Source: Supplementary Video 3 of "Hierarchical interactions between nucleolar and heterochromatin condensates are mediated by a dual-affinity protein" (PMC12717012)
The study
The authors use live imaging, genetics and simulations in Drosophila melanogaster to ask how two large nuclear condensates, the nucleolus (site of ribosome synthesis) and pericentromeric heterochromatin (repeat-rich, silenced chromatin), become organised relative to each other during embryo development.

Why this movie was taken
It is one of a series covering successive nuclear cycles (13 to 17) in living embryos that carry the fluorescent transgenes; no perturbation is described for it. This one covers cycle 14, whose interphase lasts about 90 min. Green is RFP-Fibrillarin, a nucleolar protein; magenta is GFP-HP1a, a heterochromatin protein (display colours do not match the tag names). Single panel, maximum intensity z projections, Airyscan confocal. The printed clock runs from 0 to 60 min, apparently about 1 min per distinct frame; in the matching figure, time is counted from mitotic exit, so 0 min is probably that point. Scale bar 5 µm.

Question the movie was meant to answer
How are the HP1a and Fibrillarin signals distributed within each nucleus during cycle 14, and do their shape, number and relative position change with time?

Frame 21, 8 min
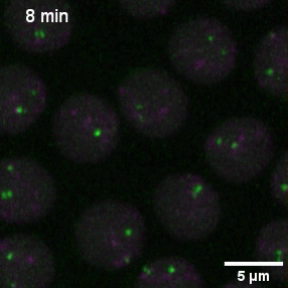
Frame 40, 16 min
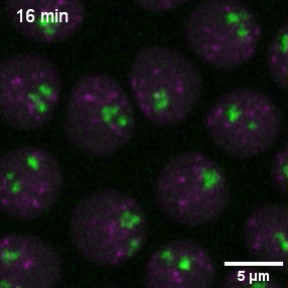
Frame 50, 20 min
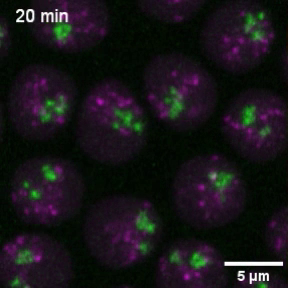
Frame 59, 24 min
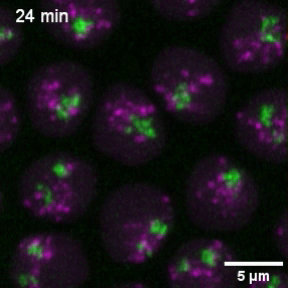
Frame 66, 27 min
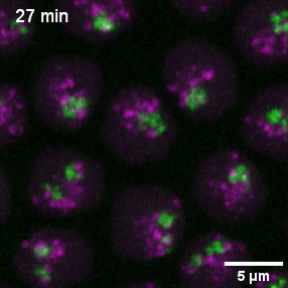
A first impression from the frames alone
Paired nucleoli grow unequally, and the weaker one carries overlapping HP1a. Frames show: in the right-hand nucleus two Fibrillarin spots are similar at 8-9 min, but by 17-22 min one is large and bright and the other is small and dim, with HP1a overlap at about 15 min and again near 22 min. In the nucleus below the central one, the smaller body also looks mixed with HP1a at 25-34 min while its partner stays a cleaner Fibrillarin body. The lower-left nucleus does not clearly follow this rule, since its larger body is the one most bordered by HP1a. Established: X and Y rDNA arrays can differ in activity in flies, with Y dominance reported in some male tissues. Inference: the weaker body could be an rDNA array being silenced early, or one losing a competition for a limited Fibrillarin pool, with HP1a as cause, consequence or bystander.

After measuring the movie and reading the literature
Unequal twin nucleoli; no consistent heterochromatin link
In one early fly embryo, all five nuclei whose two nucleoli stayed apart had one larger than the other, but the smaller one was clearly richer in heterochromatin protein in only two, about equal in two and clearly poorer in one.

What would settle this cannot be tested here: the movie has no depth, sex, rDNA label or rRNA readout, and shows one embryo with five nuclei whose two nucleoli stay measurably apart after 15 minutes.

Early fly nuclei carry rDNA on both sex chromosomes. When the two arrays stay apart, a nucleus can build two nucleoli. The first reader proposed that such pairs grow unequally and that the weaker one overlaps HP1a, perhaps because its array is being silenced.

The size difference is real: all five pairs are unequal, with the smaller body holding 0.18-0.40 of the Fibrillarin. Starting equal and then diverging is seen in one of five. In the right-hand nucleus the small body's share falls from 0.46 to 0.15 while its partner grows about five-fold, helped by a third spot that joins it. The nucleus below the centre is unequal from the start, and its small body then gains share.

The HP1a claim is mixed. The small body is clearly richer in two of five nuclei, about equal in two and clearly poorer in the lower-left one. The raw sign is positive in four of five (p=0.62). After subtracting HP1a in each body's surroundings, three of five remain positive (p=0.31). The overlap near 15 min in the right-hand nucleus lasts one distinct frame, though a later rise persists. Cycle 13 pairs are also unequal, with the small body richer in only about half. Later cycles do not test it.

Some results favour the reader. The corrected excess means position alone does not explain everything, and more unequal pairs tend to show more HP1a on the small body (rho with share -0.90 to -0.54 over four thresholds, n=5-6).

Silencing is nevertheless poorly supported. In the right-hand nucleus the gap is present at frame 35, when HP1a in the small body equals its surroundings, although it was slightly higher than in the large body at frame 23. In the other clear case the small body grows as HP1a rises. The nearest paper I opened reports that about 95% of nuclei in pregastrula males express both arrays, and that females are codominant (PMC7153946).

The source paper describes two-nucleolus nuclei as unpaired arrays and shows HP1a beside them in side view. I found no comparison of the two bodies in the passages and figures seen.

My reading, at about 65%, is unequal array start, strength or merging, plus position in the HP1a field. Seen: unequal sizes and mixed HP1a. Untested: cause, array identity and true overlap. What is left as new is small: live size shares for five pairs in one embryo.

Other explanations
1. HP1a-linked early silencing of one array. For: 2 of 5 nuclei clearly, 3 of 5 after local correction, and slightly higher HP1a on the small body of 36 at f23. Against: reversed in 1 of 5, absent raw and negative corrected in nucleus 43, absent in cycle 13, small body of 18 keeps growing; 94.8% of nuclei in pregastrula males express both arrays and females are codominant. About 5%.
2. Real local HP1a mixing on small bodies without silencing (small bodies more easily penetrated or wetted). For: corrected excess in 3 of 5. Against: negative in 2 of 5; projection cannot separate it from HP1a above or below. About 20%.
3. Competition for a limited Fibrillarin pool. For: nucleus 36 (1 of 5), small body flat while the large one grows five-fold. Against: nucleus 18's small body grows with its partner. Explains size only; about 15% as a contributor.
4. X versus Y arrays of fixed strength. For: all 5 pairs unequal; in the paper's one XY example the X-linked body looks smaller by eye. Against: later shares range 0.18-0.40 in nuclei of one genotype; sex unknown. About 15% as a contributor to size.
5. Large dense bodies exclude HP1a. For: nucleus 36. Against as a general rule: HP1a barely depends on Fibrillarin intensity over eight nuclei.
6. Bleed-through or video colour blur. Against: HP1a stays near background in the bright large body of 36. Blocky HP1a inside bright bodies does limit fine overlap. About 5%.
(3-5 may add to the main explanation.)

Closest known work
PMC7153946 (Regulation of Nucleolar Dominance in Drosophila; passages opened): nearest paper. Same question of unequal rDNA activity, by SNP RNA in situ in fixed tissue: 94.8% codominance in pregastrula males, 42.9% Y-dominant by gastrula/germband, female codominance, Su(var)3-9 role in larval brain, imaginal discs and adult germline stem cells. Differs: in the passages read, no live nucleolar size and no HP1a per nucleolus.
PMC12717012 (source; passages and figures opened): two unpaired nucleoli in cycle 14; no relative size or per-body HP1a in what I saw.
PMC10571612 (its preprint), PMC7229746 (human NORs), PMC6879204 (human nucleolar pairs): listings only, not opened.
Left as new: live size shares of five paired nucleoli in one cycle 14 embryo, and a mixed, non-significant HP1a pattern.

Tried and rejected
A 40%-of-maximum threshold undercounted small bodies and let the scale bar into nucleus 38; replaced by fixed thresholds and a mask, repeated at four levels. Early shares of 43 and 39 are not used because bodies lie off the left edge until about f38. Pixelwise Fibrillarin against HP1a showed no general exclusion. Moving the small-body mask to places equally far from the large body gave mean ranks 0.39-0.90; the reversed nucleus 39 also ranks high (0.76-0.90), so high HP1a relative to the rest of the nucleus is not specific to a fitting small body. Explaining all overlap by position was rejected: a corrected excess remains in 3 of 5.

